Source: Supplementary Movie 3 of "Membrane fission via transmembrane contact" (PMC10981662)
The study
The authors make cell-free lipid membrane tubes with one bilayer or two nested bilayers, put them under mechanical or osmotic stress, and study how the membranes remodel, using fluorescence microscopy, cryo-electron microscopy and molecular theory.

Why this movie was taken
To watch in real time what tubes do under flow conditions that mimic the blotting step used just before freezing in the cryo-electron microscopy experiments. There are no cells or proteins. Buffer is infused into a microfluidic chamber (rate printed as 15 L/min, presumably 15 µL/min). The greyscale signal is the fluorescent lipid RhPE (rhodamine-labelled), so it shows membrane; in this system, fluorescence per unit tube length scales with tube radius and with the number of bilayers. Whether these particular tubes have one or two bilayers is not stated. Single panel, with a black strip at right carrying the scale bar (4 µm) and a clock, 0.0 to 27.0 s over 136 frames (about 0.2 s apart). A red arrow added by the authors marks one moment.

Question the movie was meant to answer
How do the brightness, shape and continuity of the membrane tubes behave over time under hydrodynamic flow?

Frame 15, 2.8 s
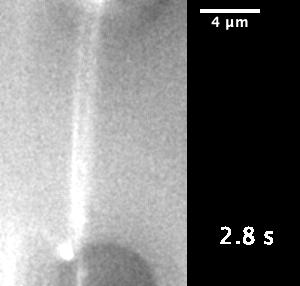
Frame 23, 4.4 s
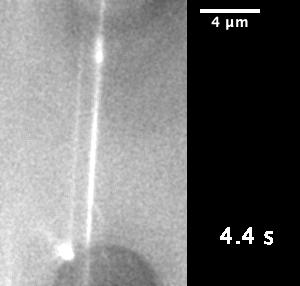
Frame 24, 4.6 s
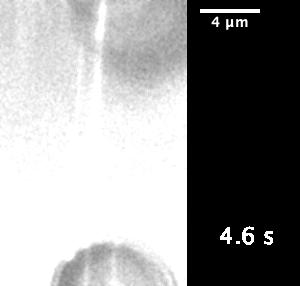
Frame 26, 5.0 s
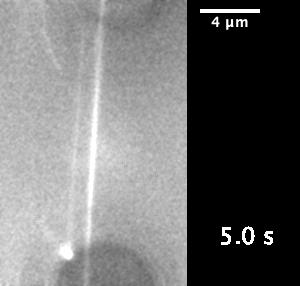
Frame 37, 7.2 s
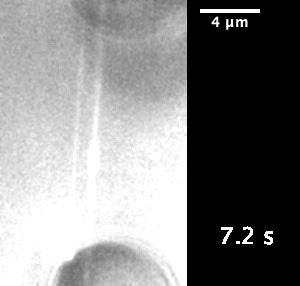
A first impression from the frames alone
One tube loses most of its membrane signal, then levels off at its neighbour's value. Seen: the brighter tube's summed RhPE signal falls from more than about four times its neighbour's to near equality by about 18-19 s, while the neighbour stays steady and both stay continuous. Established: in this system signal per length scales with radius and bilayer number. Inference: losing one of two similar nested bilayers would remove only about half the signal, so radius probably shrank as well. Levelling off at the neighbour's value, rather than thinning on to rupture, suggests a shared tension-set radius or a limit to thinning. It could also be coincidence, since there are only two tubes and early frames saturate.

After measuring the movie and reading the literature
Bright membrane tube thins to near its neighbour
In one pair of lipid tubes under flow, the brighter tube lost about four fifths of its membrane signal while blobs of membrane slid along it, then levelled off within about 20% of its little-changed neighbour, and it was the neighbour that broke.

This rests on one pair of tubes in one movie, with no radius calibration, known bilayer number or no-flow control. What happened can be measured; why is inferred.

Two lipid tubes run side by side between pillars in flowing buffer. The right tube starts much brighter. Fitting both together, it falls from 463 to about 103 units while its neighbour shows no overall trend (period means 78-108), so the ratio drops from at least 6 to 1.02 by frames 92-104. Other frame selections give late ratios up to 1.22, so "equal" means within about 20%. The right tube then stays flat. A curve with a floor beats decay to zero, though the floor depends on the curve chosen: 99 ± 6, or 68 ± 31 with a second exponential that fits slightly better. Bleaching, defocus, repeated frames and saturation do not explain the fall.

The first reader missed the blobs. Three travel up the thinning tube at 5-7 µm/s; in frames 16-62 a blob is detected in 31 of 42 usable frames on that tube and 0 of 42 on the neighbour. About 78% of the loss is over when the last blob leaves; the rest follows without blobs. I infer that flow drains an over-supplied tube, partly through bulges, until tension holds what remains.

Did it also lose an inner bilayer? The ratio lingers near 2, and six or seven steps fit about as well as a smooth curve. A repeated edge test detected all 500 planted two-to-one edges, while the real tube shows gradients of at most 1.57. That argues against a slow inner-tube break within view; a fast edge, or a break outside the view, stays possible.

A shared tension is weakly supported. When the neighbour breaks, the right tube does not respond. The common level is not plainly a safe floor either, since the tube that had been near it all along is the one that broke. One of two measurements hints that the neighbour dimmed in its last second (not). Coincidence is about as likely as a common radius.

The authors' caption already reads the fading as thinning, their text gives the tension-radius law, and they attribute bulges to flow-made tension gradients. Their cryoEM figures show bulged tubes under flow. I did not find the levelling off, the match or which tube broke there, or in passages of four related papers. It is a real but modest, unreplicated addition; many calibrated pairs would decide it.

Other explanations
1. Inner bilayer loss contributes: about 25%. For: ratio near 2 over frames 43-66 (1.8-2.1 and 1.8-2.4); six to seven steps fit about as well as the smooth curve (BIC 596, 591 against 593). Against: four or fewer steps fit worse (631 or more); no persistent moving boundary. First edge test was too noisy to decide. Repeated after dividing by the late profile: 2-to-1 edges planted in quiet late frames were detected in 500 of 500; in the real bins from frame 26 to 85 the largest step is 1.27-1.57, no full 2-to-1 step. Limits: 8 of those 10 bins peak at the top limit of the search, a fixed gradient, often above the null (95% 1.36); fast edges (20 px/frame) blur to about 1.6, so these, or an edge outside the view, are not excluded. One of two bilayers cannot alone give a 4.5-fold fall.
2. Coincidence of levels: about 40%. One pair, match within about 20%.
3. The two tubes share tension mechanically: about 10%. Scission of one leaves the other unchanged, though rigid pillars would hide coupling.
4. A physical lower limit to radius: about 15%. Uncalibrated; the neighbour sat near this level for over 20 s and then broke.
5. Bleaching, scaling, defocus or saturation as main cause: under 5%. Neighbour shows no overall fade while background falls from about 187 to 75; width constant.
(Rivals overlap; they need not sum to one.)

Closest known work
Nearest: PMC10981662 (source, opened): same movie, thinning by flow, tension-set radius, bulges ascribed to flow-made tension gradients. Left as new: the time course, the levelling off close to the neighbour, blobs on only one of the two tubes, and which tube broke, all for one pair.
PMC11617631 (opened, passages): flow-induced fission caught by cryoEM and high-tension constriction; no real-time pair in those passages.
PMC6876568 (opened, passages): nanotube curvature rises to a plateau during steady pulling, but needs the protein reticulon; lipid-only controls do not change.
PMC3211838 (opened, passages): nanotube radius from tension, bending and junctions; no drainage under flow found.
PMC10520655 (opened, passages): radius from fluorescence; no flow thinning found.
Search entries only: PMC6334941, PMC7018976, PMC5576516.

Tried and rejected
Bleaching, gain, defocus and saturation as main cause. Decay to zero and a single factor-of-two step. First edge test, inconclusive; repeated with planted edges. Thinning of the neighbour just before scission: frames 122-125 read 69-73 against 89.6 ± 6.8 in 100-119, but the separate fit gives 91 ± 13 for 117-125; this weighs against calling the neighbour unchanged right up to its break, and is left open. Fits in frames 5-15 and in debris frames such as 90, 100 and 101 are unusable.

